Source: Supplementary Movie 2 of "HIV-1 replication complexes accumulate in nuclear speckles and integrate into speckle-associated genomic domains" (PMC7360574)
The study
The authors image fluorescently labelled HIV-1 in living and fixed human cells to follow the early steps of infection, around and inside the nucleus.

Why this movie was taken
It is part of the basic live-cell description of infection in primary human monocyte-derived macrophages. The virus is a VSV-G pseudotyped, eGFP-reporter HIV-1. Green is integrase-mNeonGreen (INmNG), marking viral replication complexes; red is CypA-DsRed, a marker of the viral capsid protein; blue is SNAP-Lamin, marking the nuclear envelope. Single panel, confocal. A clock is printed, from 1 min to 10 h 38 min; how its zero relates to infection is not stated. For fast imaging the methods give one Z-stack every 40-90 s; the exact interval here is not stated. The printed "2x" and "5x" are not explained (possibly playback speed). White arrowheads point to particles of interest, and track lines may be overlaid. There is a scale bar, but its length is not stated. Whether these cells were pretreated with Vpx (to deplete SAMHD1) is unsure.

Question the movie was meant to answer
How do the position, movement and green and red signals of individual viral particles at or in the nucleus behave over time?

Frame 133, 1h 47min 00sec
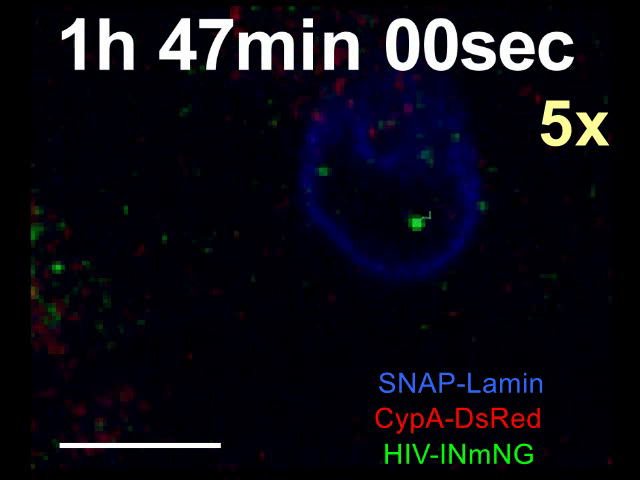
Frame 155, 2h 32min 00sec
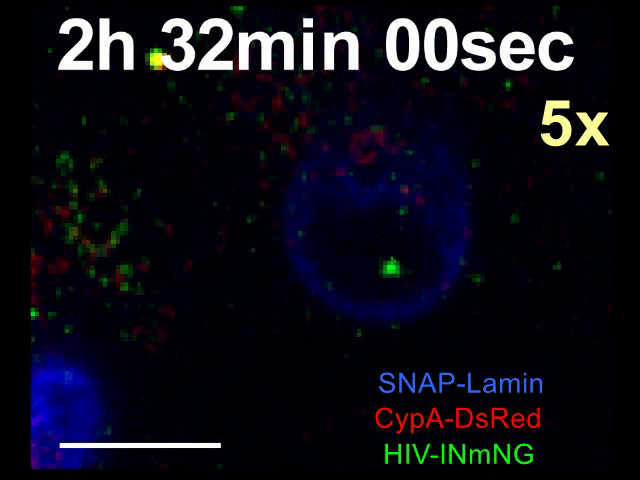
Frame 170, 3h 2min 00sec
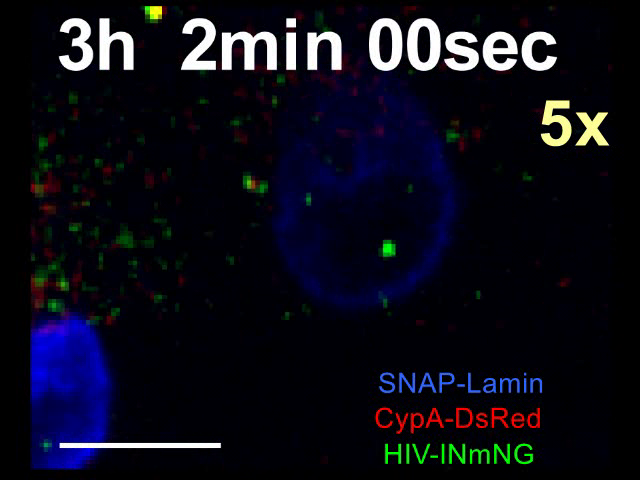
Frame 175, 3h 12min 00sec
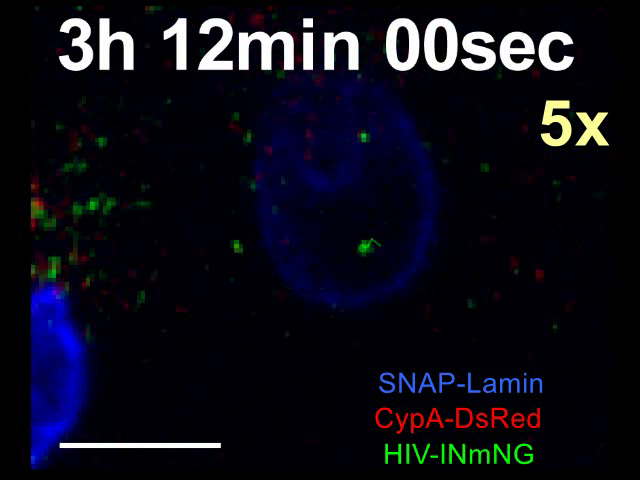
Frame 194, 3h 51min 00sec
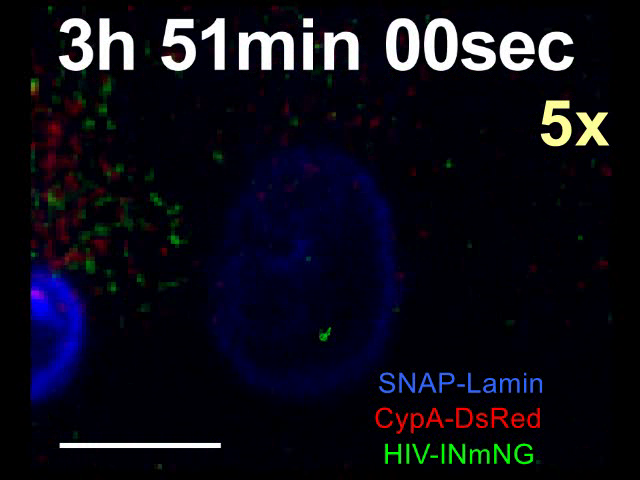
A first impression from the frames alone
Separate nuclear replication complexes converge twice on one site and stay together. Seen: two INmNG spots approach and become one at about 1h 16min (author label Merge1). A second companion is resolved by about 6h 15min, is still separate at 6h 43min, and joins at about 6h 44min (Merge2). The spot stays single to 10h 38min, apart from the unshown gap at 7h 04min to 7h 32min. Established: other work reports HIV-1 complexes clustering at nuclear speckles in macrophages. Inference: one site captures successive complexes hours apart. The second companion's approach is not shown, so a temporary split of the first pair could look the same. Complexes entering near one another and confined locally could also meet by chance.

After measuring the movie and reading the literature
HIV cluster's third arrival may be a split
In one macrophage nucleus two HIV complexes clearly meet and stay together, as the authors report, but the 'third virus' said to join hours later first appears right beside the cluster, so this movie cannot tell a newcomer from a piece that split off and rejoined.

What could not be tested comes first. Telling a newcomer from a split needs the full Z-stacks or two-colour viruses; this movie is a single-colour projection of a thin slab, in one nucleus, with one such event. It also has no speckle marker, so 'one site captures successive complexes' is untested.

The convergences are the authors' own result. The text, movie description and Supplementary Fig. 2a,b describe complexes 1 and 2 merging at 6h12 and a third entering at 10h25 and joining.

The first merge holds up. A dim companion is found apart from the brighter complex in at least 90% of frames 40-80 and disappears as a separate spot by 95. Brightness adds: 147 and 48, sum 186, then 182. Supplementary Movie 1 shows a similar author-labelled merger; Movie 3 starts too late to test arrival.

The second event is ambiguous. No second spot occurs in 91 distinct frames (155-246). The cluster then lengthens at 252-257 and resolves into two spots 1.2 um apart at 258-259. No approaching spot can be followed, only isolated specks. In the 14 frames with two resolved spots the main spot is 162 instead of 229, the companion 75 and the sum 242 (p=0.98 against 229). Background and lamin brightness were by then mostly back to the earlier level. The published trace has no visible step at M2. Figure and movie times for complex 3 disagree, and a red question mark remains over one.

Other measurements go against a split. Single-spot frames within the separation read 169 and the cluster afterwards 190, instead of returning to 229; a 2-um aperture agrees (29.4k and 29.7k against 32.7k). Main and companion brightness are not anticorrelated (p=0.90, n=14). The cluster left the slab at frame 247 and was dim, with its surroundings, before two spots were seen. Frames are not independent, and a median of 162 occurs in 2% of earlier 14-frame windows. Gradual dimming plus a newcomer arriving from above or below could give the same numbers. Supplementary Fig. 3 reports that 48-h clusters hold together.

I therefore put a temporary split at about 45%, a third arrival at 40% and unresolved overlap at 15%. If it were a split, the nearest published case is fusion and fission of CPSF6-marked HIV organelles in THP-1 cells (PMC10117160); new would be only an integrase-labelled example in a primary macrophage. The decisive check is the original Z-stack from 5h35 to 6h05.

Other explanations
1. A third complex enters and merges (authors' reading), about 40%. For: authors had whole stacks and label complex 3; the spot after M2 exceeds the main spot of the pairs (p=0.01), though re-joining predicts this too; dimming explains the missing net rise. Against: no visible approach; times disagree: Suppl. Fig. 2a shows complex 3 apart at 10:25-10:28 and merged at 11:19 (with a stray red '?'), and 2b marks M2 near 10 h, while the movie (zero = 5 hpi) shows one spot at the first times and two up to about 11:43.
2. Complexes never truly joined, overlapping below resolution or in depth and then moving apart, about 15%. For: the spot leaves the slab at frame 247. Against: no second spot in 91 unique frames.
3. One capture site v. chance meeting in a confined region: not testable here (no speckle marker). The paper's fixed-cell speckle data support a preferred site, not this movie.
4. Noise or overlay: unlikely; 14 distinct frames against 0 of 91 before.

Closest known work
PMC7360574 (source; passages and figures opened): same movie, same two events; reads complex 3 as a new entry.
PMC10117160 (opened, passages): nearest for the split reading. CPSF6-mNeonGreen HIV-1 organelles in THP-1 cells undergo 'fusion and fission' at 24-72 h. Same: nuclear HIV clusters split and fuse. Differs: host CPSF6 label, cell line, later. Left as new: only a possible split of an integrase-labelled cluster in a primary macrophage near 11 h, 1 event, unproven.
PMC8169111 (opened, passages): two viral cDNA spots leave one IN.SNAP spot in turn, so one spot can hold several complexes; not integrase leaving integrase.
PMC12774418 (opened, passages): CPSF6 puncta form apart, then fuse with speckles live.
PMC12811339 (opened, passages): capsid clusters in speckles of macrophages; clusters move to other viral DNA after lenacapavir.
PMC7780146 (opened, passages): fixed multi-genome clusters at speckles.
PMC6400501: search result only, not opened.

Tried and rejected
Thresholded total flux: too noisy, replaced by a two-Gaussian fit. First tracker locked onto printed text, redone. Repeated frames inflated n; near-identical fits removed. First display-scale check included printed text; a text-free one shows a general dip at 247-253 and recovery by 263-300, so the 248-253 dimming (127) is not used as evidence for a split. Anticorrelation of main and companion, expected if flux passed between them from frame to frame: absent. Sliding-window null: a 162 median is rare but does occur (2% of 14-frame windows), so p=6e-5 overstates the evidence. An envelope-docked green/red particle at frames 209-218 could not be followed inside. 'One site captures successive complexes': rejected for this movie, no site marker.

